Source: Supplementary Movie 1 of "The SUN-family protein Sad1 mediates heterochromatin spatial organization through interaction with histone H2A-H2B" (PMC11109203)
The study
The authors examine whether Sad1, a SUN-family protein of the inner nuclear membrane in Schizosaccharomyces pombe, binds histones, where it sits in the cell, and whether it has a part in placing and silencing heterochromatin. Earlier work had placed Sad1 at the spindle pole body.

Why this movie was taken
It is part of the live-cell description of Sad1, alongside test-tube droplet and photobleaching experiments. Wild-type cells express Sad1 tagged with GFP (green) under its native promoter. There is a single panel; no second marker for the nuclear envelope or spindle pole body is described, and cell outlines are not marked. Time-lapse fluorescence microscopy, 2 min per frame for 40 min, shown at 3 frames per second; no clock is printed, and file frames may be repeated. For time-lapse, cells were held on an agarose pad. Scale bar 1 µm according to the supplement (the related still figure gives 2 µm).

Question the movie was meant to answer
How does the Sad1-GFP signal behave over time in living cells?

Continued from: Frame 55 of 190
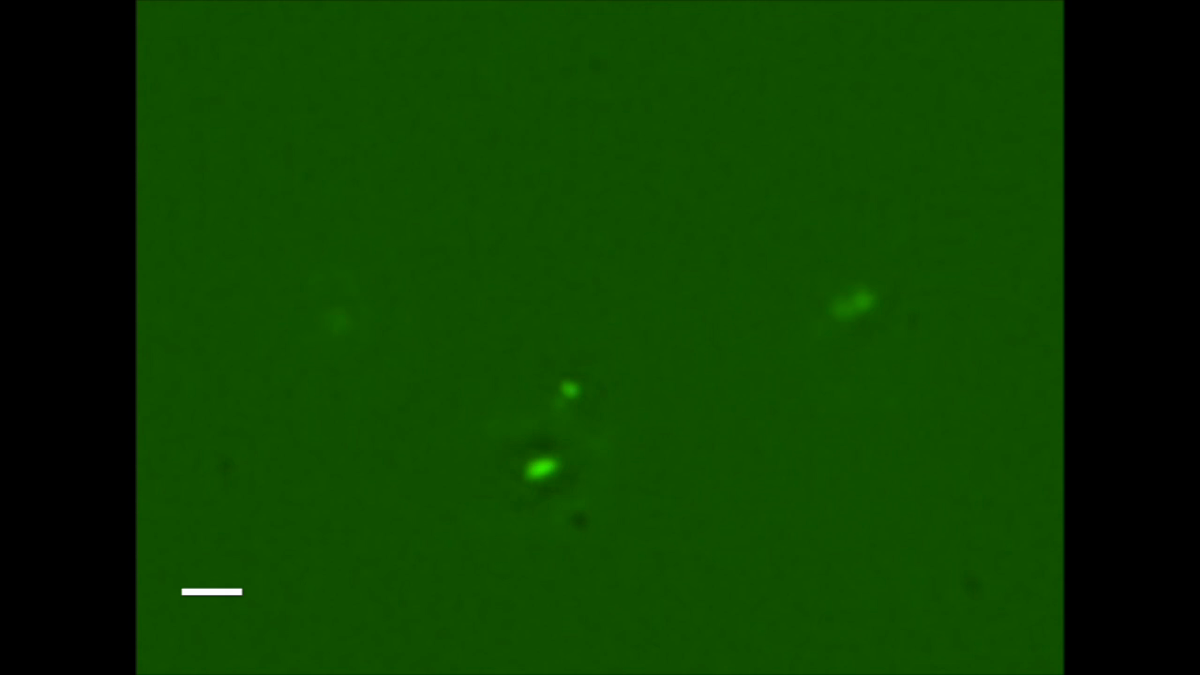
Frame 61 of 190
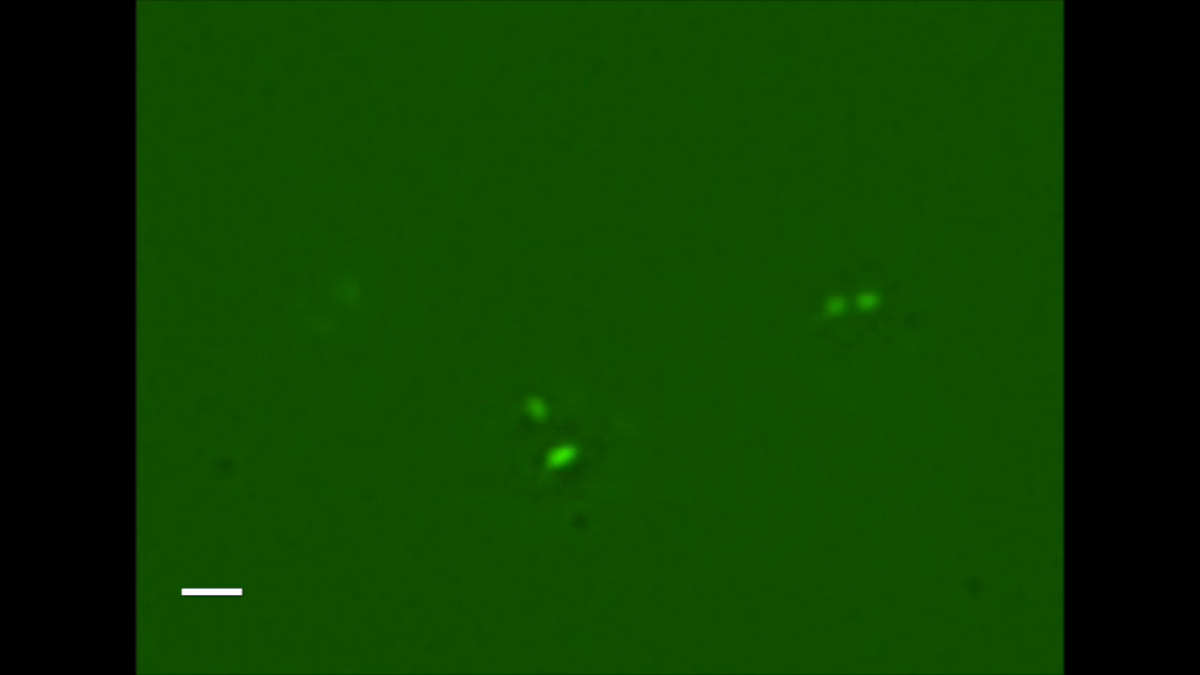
The isolated Sad1 assembly has resolved into two compact foci of similar brightness, the clearest splitting-like event so far. The lobes seen before now have a dark gap between them, and their centres have moved from about 0.35–0.75 to 0.55–1.1 µm apart. Together the two foci hold the same total signal as the assembly did one and two steps earlier, shared almost equally, so an existing Sad1 pool has divided and no large new cluster has arrived. Duplicated SPBs, each retaining Sad1, separating on a short mitotic spindle would fit. Half of the Sad1 moving off along the envelope, or two sites that had overlapped in depth tilting apart, would also conserve the total; both foci are sharper, so refocusing contributes. Continued separation would favour a spindle.

The close pair reverses its widening: projected spacing falls by about a third and its axis turns nearly 50 degrees, as the sites move in opposite directions, the smaller one farther. This weakens my earlier suggestion of a lengthening spindle, and favours a rolling nucleus or sites sliding along one envelope, though separate nuclei remain possible. They do not fuse.

The faint group's main spot shifts about 0.5 to 1 µm at nearly the same brightness, with a weaker spot beside it, giving no sign of Sad1 loss there.

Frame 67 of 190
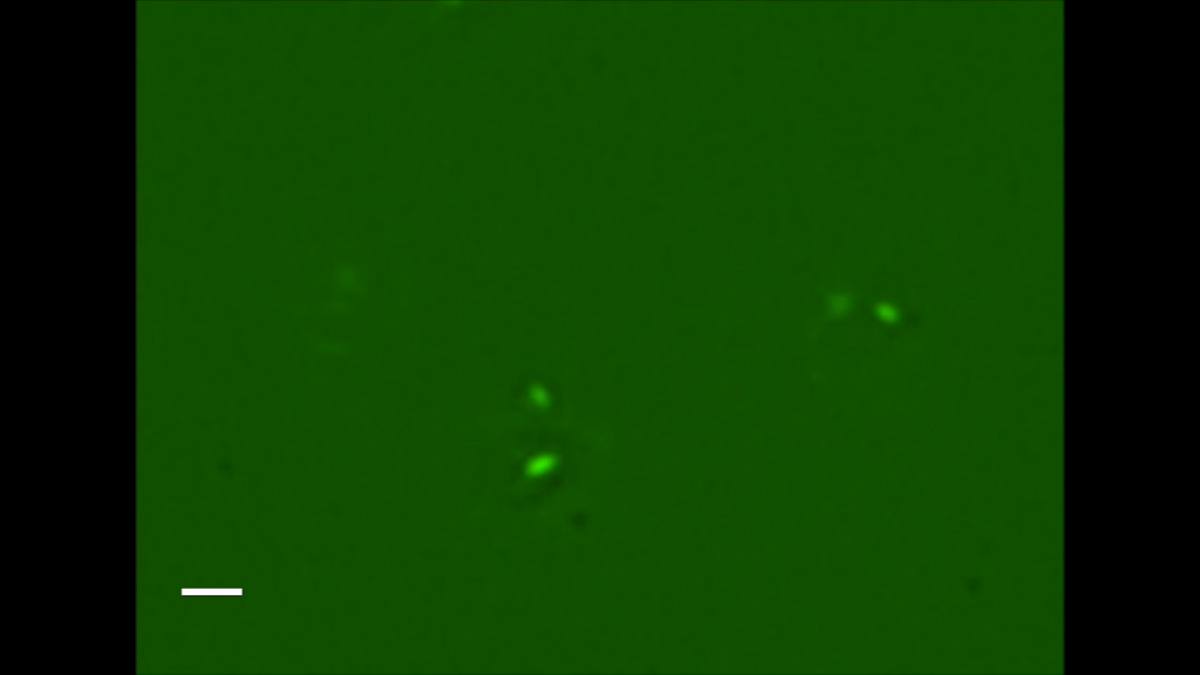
The Sad1 assembly that was a single focus keeps coming apart. Its two foci are now about 0.8–1.6 µm apart, roughly half again wider than a step ago, and their axis has turned only about 20 degrees. Continued separation, the test set earlier, supports duplicated SPBs moving apart on a short early spindle. The rate of about 0.13–0.26 µm/min is slow for anaphase B, so this would be an earlier phase if it is mitosis. However, one focus does nearly all the moving and sharpens while the other stays and blurs, so a second Sad1 cluster sliding from the SPB, or a tilting nucleus, still fits. The blurred focus keeps most of its total signal, so the two have probably gone to different depths and still carry similar amounts of Sad1.

The close pair also widens by about a quarter while its axis turns about 25 degrees, again reversing its last change. Such back-and-forth spacing still favours sites carried by a rolling nucleus or sliding along the envelope.

In the faint group, the dim spot persists with weak traces nearby. A signal at the field edge, seen more weakly in the same place three steps earlier, probably belongs to another nucleus moving in and out of view.

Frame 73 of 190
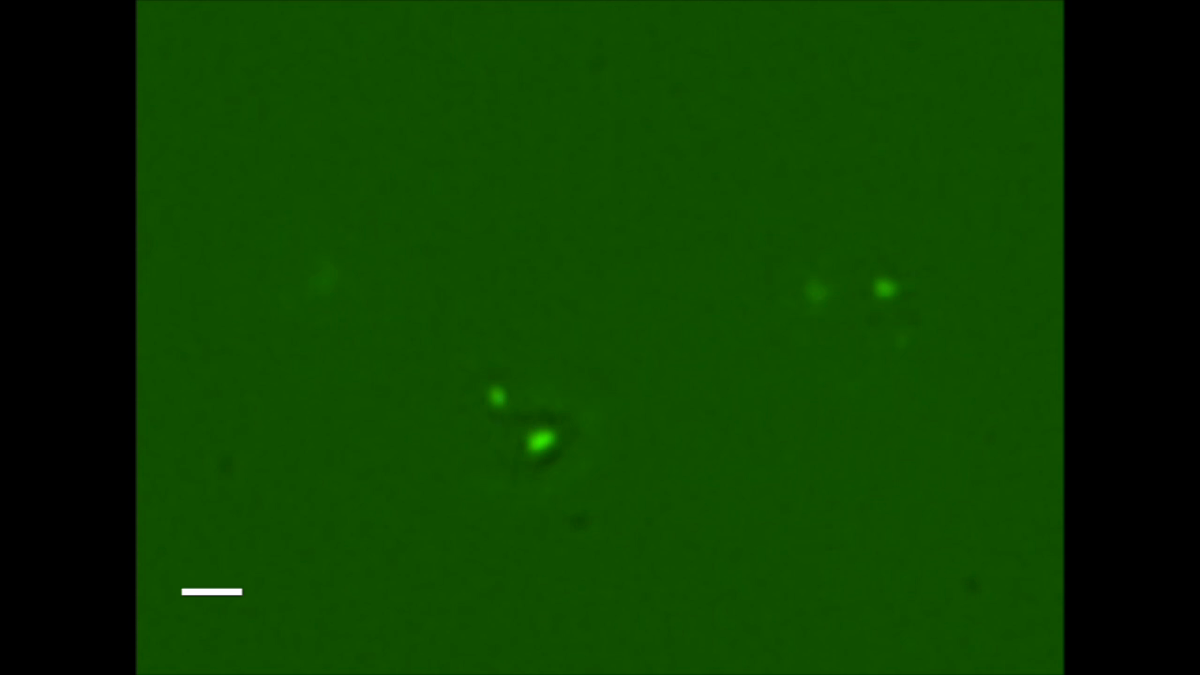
The Sad1 assembly that was once a single focus separates for a third consecutive step. Its two foci are now about 1.1–2.3 µm apart, roughly 40% wider, while their axis turns only about 15 degrees. The focus that stayed behind last time now provides nearly all the outward movement, as both also shift sideways together. This weakens the idea of one mobile cluster sliding from a fixed SPB and strengthens duplicated SPBs on an early spindle, widening at about 0.16–0.32 µm/min. A tilting nucleus remains possible. In other fission yeast work, spindle length pauses near 2–3 µm before anaphase B, so a plateau followed by faster elongation would support mitosis.

The close pair behaves differently: its axis swings about 45 degrees while its spacing falls about 10%, again fitting a turning nucleus or sites sliding along the envelope.

In the faint group, one dim spot remains; a weak new spot appears near the separating pair, its origin unclear. The field-edge signal has gone, perhaps by leaving focus or the field.

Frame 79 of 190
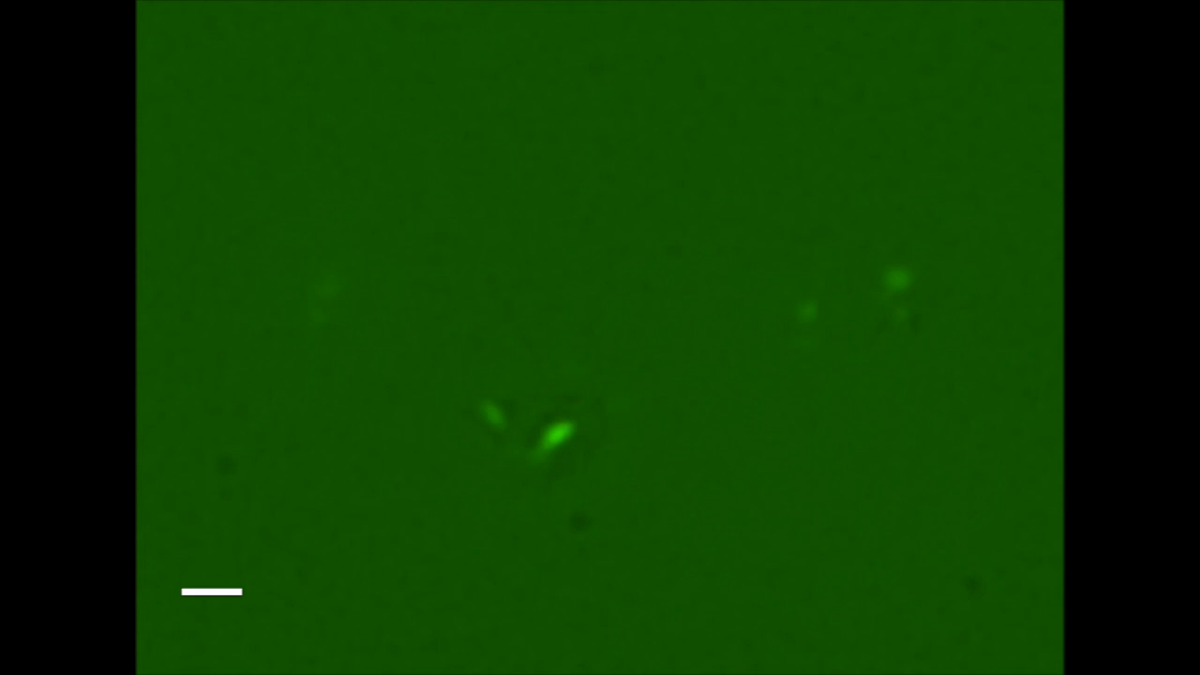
The Sad1 assembly that was once a single focus separates for a fourth consecutive step. Its two foci are now about 1.6–3.2 µm apart, nearly 40% wider, with the axis turned about 15 degrees. Both now move outward, the brighter focus contributing about two thirds of the widening, as they also swing in opposite senses around each other. This fits duplicated SPBs pushed apart by a turning spindle better than one cluster sliding from a fixed SPB. The rate, about 0.2–0.4 µm/min, has crept up but stays below the 0.75 µm/min of wild-type anaphase B [PMC6517423]; it lies within the range of a spindle still growing before anaphase, which in other work reaches about 0.4 µm/min at 36 °C and grows to about 2.5 µm before its plateau [PMC6765184]. At the larger scale the spacing exceeds a typical interphase nucleus, making tilt unlikely; at the smaller scale tilt survives.

Each focus has a weak companion on the same side, perhaps a minor Sad1 cluster, though such matching offsets could be optical.

The close pair turns over 25 degrees while its spacing grows by less than a tenth, and both sites elongate in different directions, again suggesting a turning envelope plus defocus. The faint group shows two dim spots again.

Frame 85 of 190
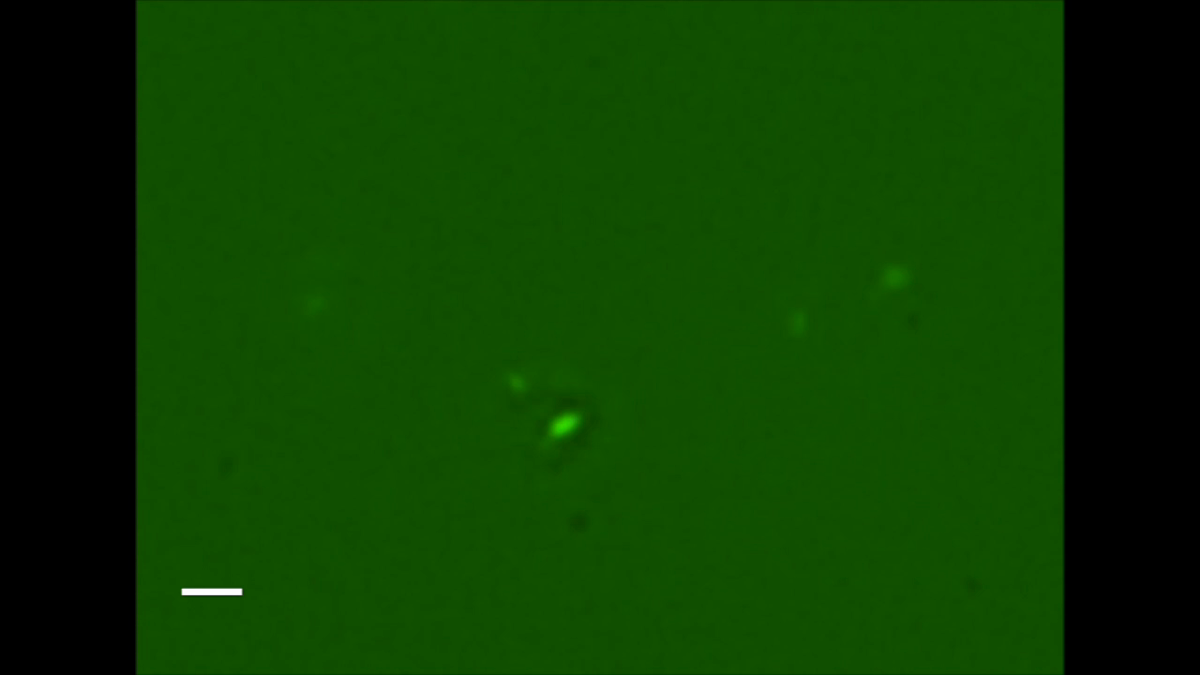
The Sad1 assembly that was once a single focus separates for a fifth consecutive step, but more slowly. Its two foci are now about 1.8–3.6 µm apart, roughly 12% wider, and the rate has fallen by more than half, to 0.1–0.2 µm/min, while their axis turns only about 5 degrees. Slowing near this length could mean that a mitotic spindle is approaching its pre-anaphase plateau, as forces pushing and holding the SPBs come into balance, but one slower step is not a plateau. The weaker focus makes most of the outward movement. Its faint companion has gone and its partner's is no longer distinct, so these were probably optical or transient rather than stable Sad1 clusters.

The close pair turns back by about 25 degrees, undoing its last turn, with nearly constant spacing. The smaller site moves 0.65–1.3 µm while its bright partner moves under a third as far. A nucleus rocking to and fro, or a site sliding back along one envelope, would fit this reversal better than steady rotation. They remain separate. The faint group now has one dim spot and a trace, with identities uncertain.

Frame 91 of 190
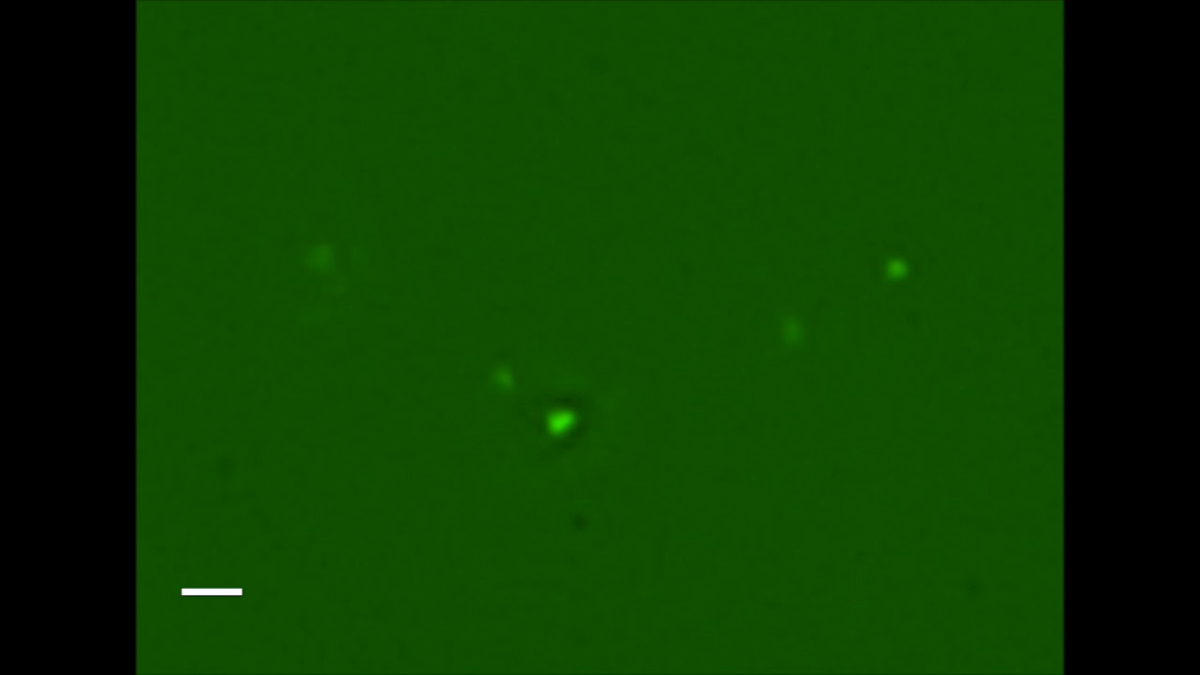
The Sad1 assembly that was once a single focus separates for a sixth consecutive step. Its two foci are now about 2–4 µm apart, roughly 14% wider, and both move outward by nearly equal amounts while their axis turns only about 6 degrees. This symmetry again fits duplicated SPBs on a spindle. The rate, about 0.13–0.26 µm/min, recovers slightly, so the slowing is not a plateau, and there is still no sign of fast anaphase B. Spindle length would fit an early stage better at the smaller scale, since wild-type spindles in other work reach about 2–3 µm before anaphase [PMC6765184]. One of the foci sharpens and brightens while its partner stays blurred, as if the spindle were tilted in depth.

The close pair also widens by about 12%, mostly through the smaller site, but given its earlier reversals this need not be spindle growth. Its bright focus becomes more compact and loses its tail, probably by refocusing.

In the faint group, the former trace strengthens while the former main spot fades. Two sites exchanging depth on a tilting nucleus could explain this without Sad1 loss, though movement between sites remains possible.

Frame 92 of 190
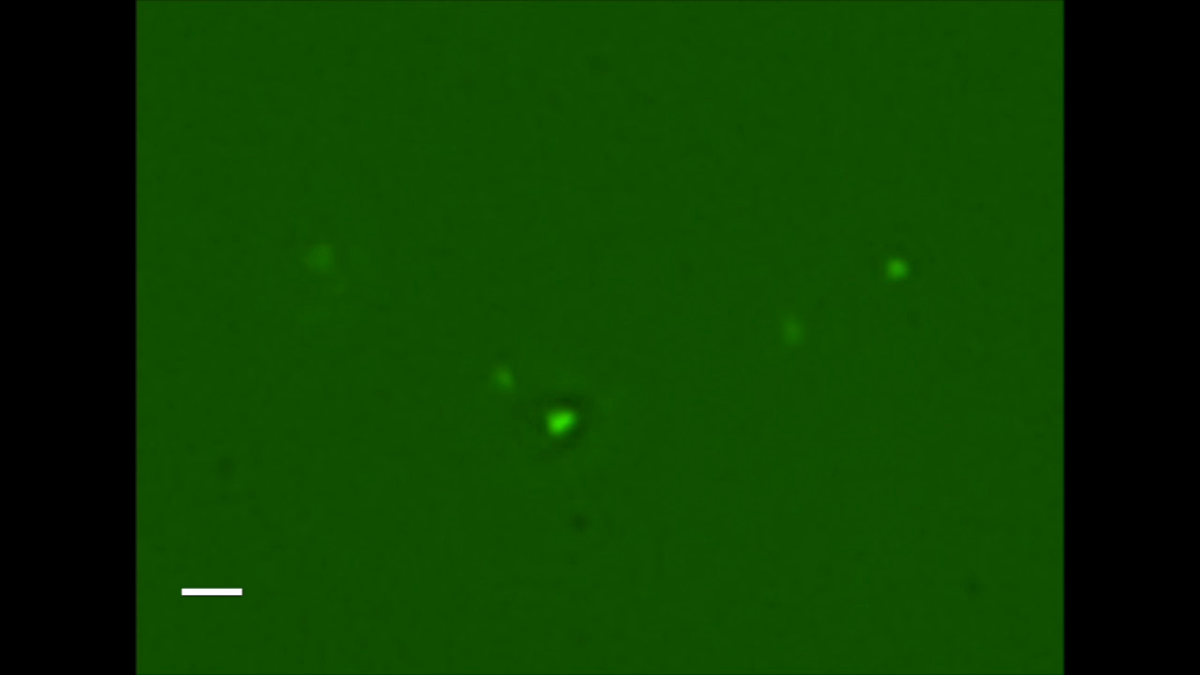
The Sad1 assemblies show no resolvable change. Both foci of the separating assembly keep their spacing of about 2–4 µm, and the close pair keeps its positions, shapes and brightness. This is the same time point held in the file, as each recorded image has been so far, so it cannot count as the pre-anaphase plateau or as evidence that Sad1 has stopped moving. At the stated 2-min interval the sixteen images seen so far cover 30 min, of which the separation fills the last 12.

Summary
Sad1 crosses the inner nuclear membrane and, from other work, links the SPB and centromeres to cytoplasmic microtubules. In this movie Sad1-GFP stays concentrated in compact, moving foci, with a very weak, spotty arc beside the isolated one that probably marks the rest of its envelope. The close pair persists throughout without fusing; its axis turns back and forth and its spacing fluctuates, from a minimum at frame 37 to a maximum at frame 55. A rolling nucleus, or Sad1 sites sliding along one envelope, would fit, but separate nuclei remain possible. The isolated focus becomes two-lobed at frame 55, resolves at frame 61 and separates in every step to about 2–4 µm by frame 91, probably as duplicated SPBs on a spindle before anaphase B. The dim group keeps at least one spot throughout, but its spots cannot be tracked individually. The file holds only sixteen different images, 30 min at the stated 2-min interval rather than 40; frames 55–91 run from 18 to 30 min. From frame 96 the file replays the same images, so the apparent return to a single focus there is not fusion.

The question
The movie answers partly. Sad1-GFP behaves as persistent, mobile foci rather than one fixed spot: frames 1, 25, 49, 73 and 91 show bright assemblies that shift, turn, and change shape and brightness. One focus becomes two (frames 55–61), its total signal conserved and shared almost equally, and they keep separating through frame 91. No fusion is established: the close pair approaches by frame 37 but parts by frame 43, and apparent mergers in the dim group are ambiguous. The bright assemblies each lose about 30% of their total signal over the movie, as shared bleaching would cause, so individual dimming is mostly defocus. Without z-stacks, envelope, SPB or histone markers, the movie cannot show which foci are SPBs, whether splitting is mitotic or droplet-like, or whether Sad1 contacts heterochromatin.

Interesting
1. The isolated assembly divides into two foci that separate over six consecutive steps at about 0.1–0.4 µm/min, below the 0.75 µm/min of wild-type anaphase B [PMC6517423]. This could be SPB separation early in mitosis. I am moderately confident; at the smaller scale the final 2 µm matches a pre-anaphase spindle [PMC6765184], while at the larger scale 4 µm would be long for one. Image with an SPB marker (Sid4 or Cut12) and labelled tubulin in z-stacks, through to anaphase.

2. The close pair stays unequal, one focus holding about twice the signal of the other through frame 73 and three to four times later, while its axis swings widely. It could be an SPB plus a second Sad1 cluster on one envelope. Confidence is low, since separate nuclei fit too. Label the envelope, SPB and Swi6 or Taz1, then depolymerise microtubules with MBC: microtubule-driven motion should fall.

3. After splitting, the two foci share the Sad1 signal nearly equally (about 52:48 at frame 61, 55:45 at frame 91), although their peak brightness differs as they leave focus. Equal sharing would fit old and new SPBs carrying similar Sad1. Confidence is low, as single planes miss out-of-focus light. Measure summed z-stack intensity against an SPB marker, with an age-reporting tag and photobleaching of one focus.

